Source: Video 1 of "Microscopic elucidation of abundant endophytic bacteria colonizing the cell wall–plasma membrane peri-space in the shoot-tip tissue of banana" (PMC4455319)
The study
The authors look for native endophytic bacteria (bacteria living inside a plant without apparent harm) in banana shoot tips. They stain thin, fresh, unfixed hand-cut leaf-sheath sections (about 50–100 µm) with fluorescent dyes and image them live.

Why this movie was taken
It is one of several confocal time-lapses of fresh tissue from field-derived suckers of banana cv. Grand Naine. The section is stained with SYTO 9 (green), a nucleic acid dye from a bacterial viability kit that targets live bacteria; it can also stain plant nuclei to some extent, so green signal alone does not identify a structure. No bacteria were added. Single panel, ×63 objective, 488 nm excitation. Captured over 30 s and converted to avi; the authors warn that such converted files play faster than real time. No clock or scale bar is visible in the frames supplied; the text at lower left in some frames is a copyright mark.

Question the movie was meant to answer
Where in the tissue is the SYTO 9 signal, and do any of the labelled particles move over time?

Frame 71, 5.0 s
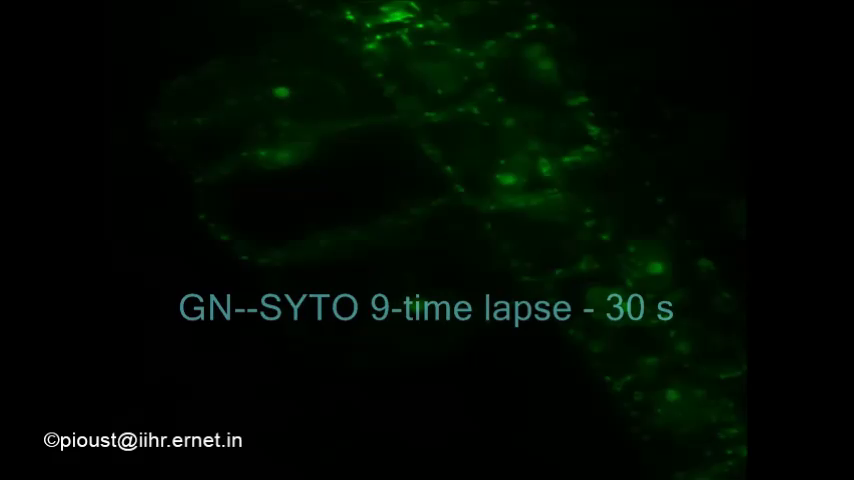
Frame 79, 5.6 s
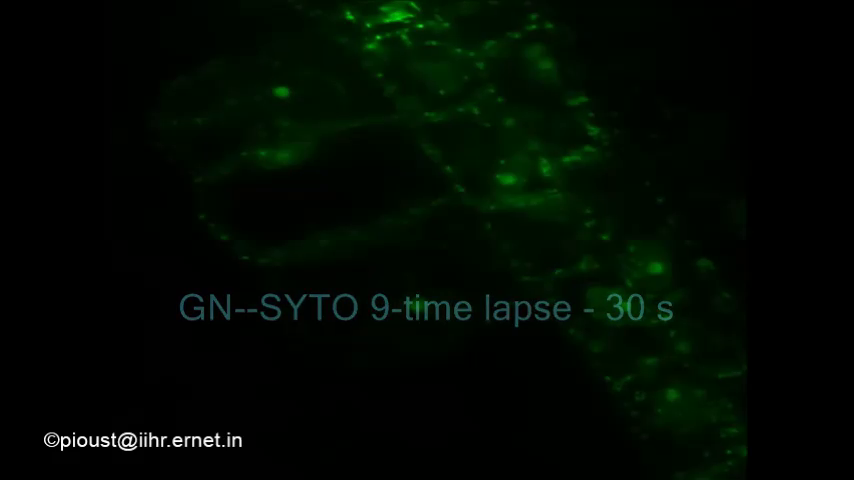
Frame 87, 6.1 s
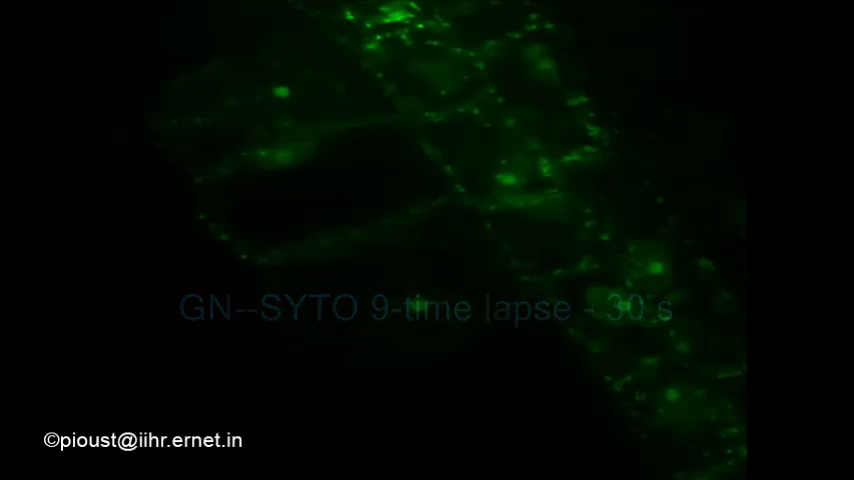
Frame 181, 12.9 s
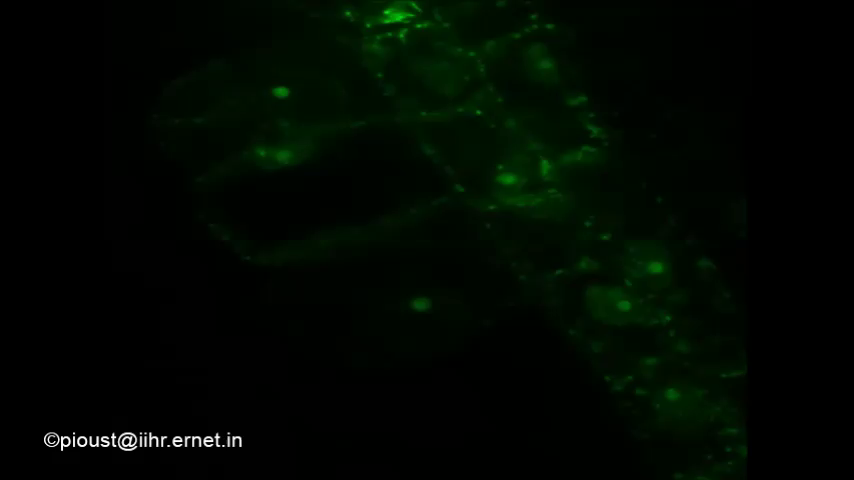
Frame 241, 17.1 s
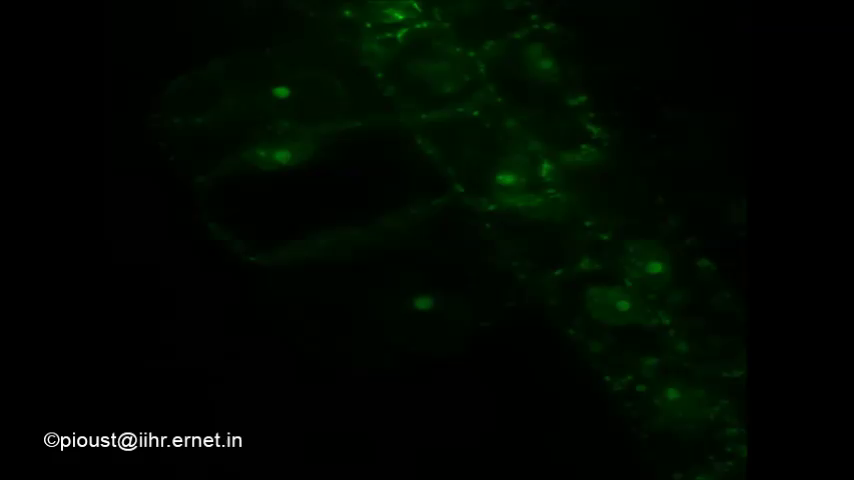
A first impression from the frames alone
Three separate movements slow or stop together near 21 s. Seen: the particle at the compartment's outer corner creeps along the lower margin from about 5 s, covers most of its path between about 12 and 21 s, then nearly stops. Over the same period the dim cell's nucleolus-like body drifts toward the inner tissue by a similar distance and also pauses after about 21 s. The notes record that the particle running along the inner boundary halts by about 21 s as well. Meanwhile the two compact bodies above the compartment, the inner nuclei and the diffuse lower margin stay nearly fixed. Inference: the notes treat these as independent events, but a shared stop suggests a common driver. Candidates are local relaxation or pressure change in the cut outer cells, flow of a fluid layer, or actomyosin activity that starts and stops across neighbouring cells. The corner particle moves slightly downward and the nucleolus slightly upward, so a rigid slide of this corner is not enough. Three tracks can stop together by chance. If they are coupled, the particle runs are weaker evidence for either bacterial motility or single-organelle transport.

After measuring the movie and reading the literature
No shared stop shown for three drifting bodies
In one recording of a banana leaf-sheath section, three drifting fluorescent bodies all slow late on, but only two of the three (2 of 3) have clear slowing times near 20-21 s, and neither their speeds nor 43 tracked movers in the field show a common stop, so a single driver is not supported, though not excluded for two of them.

The first reader proposed that three bodies around a dark outer compartment stop together near 21 s, implying one driver. The bodies and their movements are real: a particle at the compartment's corner creeps along the margin, a nucleolus-like body in the dim cell drifts inward, and a third particle runs along the inner boundary, while the wall junction, lower margin and most neighbouring nuclei hardly move. Stage drift is therefore excluded.

The decisive tests, uncompressed frames, inhibitors, balanced mounting and a wall channel, cannot be run from this file. Its 432 frames contain about 50 distinct images, with a full refresh every 60 frames, including frame 301 at 21 s. Video 2 is the same recording re-encoded, so it checks the tracks but is no repeat.

All three bodies slow after about 21 s, but only two of three have localised times: the runner just before 20 s, after which it drifts back, and the corner particle near 21 s, which later advances again. The nucleolus does not stop; on refresh frames it covers 2.3 and 2.7 px after 21 s, against 2.1 and 2.1 px before its burst, and its fitted slowing could lie almost anywhere. Onsets differ too.

After dropping refresh steps, none of the three pairs correlates in speed (r 0.06 to 0.19). Synthetic pairs gave 0.5 to 0.8, but these shared bursts as well as a stop, so the test could miss a shared stop alone. In the field, 43 of 328 tracked spots moved, and 7 of 43 stopped in the window around 21 s; that census lost the runner and censors stops at track ends. Video 3, the one independent time-lapse, shows no common stop among 15 movers.

Several results lean the other way. Smoothed corner-runner correlation was 0.69; a broken line near 21-22 s fits the nucleolus better than a straight one; nucleus N1 also levels off then; and three random movers would stop this close only 5.4% of the time. That last figure ignores that the three were chosen from many.

I favour independent stop-and-go motion, selected after the fact, at about 75%. Runs and pauses are ordinary for plant organelles. What drives each body, and whether any spot is a bacterium, is untested. A local relaxation touching two bodies is not excluded, since outer cells change focus or signal during the movie. The paper reports occasional moving peripheral particles, without tracks or stop times in the passages read. Nothing new is established.

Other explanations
(1) Shared mechanical or osmotic relaxation of the water-mounted section: ~12%. For: outer cells change focus or signal (lower body 23 to ~35, corner contrast 98 to 25); N1 shifts ~3 px at a similar time; staining and mounting worked best in water. Against: walls, margin and neighbouring bodies mostly within ~1 px per refresh interval, different directions, null speed correlations, no field-wide slowing at idx 35. (2) Cytoplasmic flow or actomyosin activity shared across cells: ~5%. For: runner and N1 appear to border the same inner cell, r=0.35, uncorrected p=0.04, one of six pairs. Against: 0 of 3 pairs among the named bodies correlate. (3) The apparent common stop is mainly a codec or focus effect: ~8%. For: about a third of corner and runner displacement is recorded at refresh steps. Against: both encodings and refresh frames alone show the displacements. (4) Stage drift: excluded by fixed landmarks.

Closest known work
Nearest: PMC4455319 (opened), the same movie; same: occasional moving peripheral particles; differs: no timing. PMC4038436 (opened in passages): same group and tissue; intracellular motile particles persist in 2,3-butanedione monoxime, latrunculin B or nocodazole; no shared stop in passages read. PMC13680970 (opened in passages): direct, hitchhiking and hydrodynamic coupling of organelle motion in N. benthamiana, with run and pause durations; within cells, not across cells. PMC2435237 (opened in passages): needle touch gathers organelles and immobilises a peroxisome at ~1 min; slower and induced. PMC12122750 (abstract opening only, not opened): SYTO 9 with MitoTracker and time-lapse in tobacco and mung bean. Left as new: nothing established.

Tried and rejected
Corner-runner coupling (smoothed r=0.69): single-image r is 0.28 with refresh steps and 0.12 without. Nucleolus-N1 link (smoothed 0.44-0.46): fell to 0.01. Exponential relaxation of the nucleolus: mse 0.66, between line 0.76 and broken line 0.52. Whole-field drift: rejected by landmarks. Video 2 as a replicate: rejected, same recording. A check failed on a library argument and was rerun as a check. No micrometre speeds: this field has no scale bar.

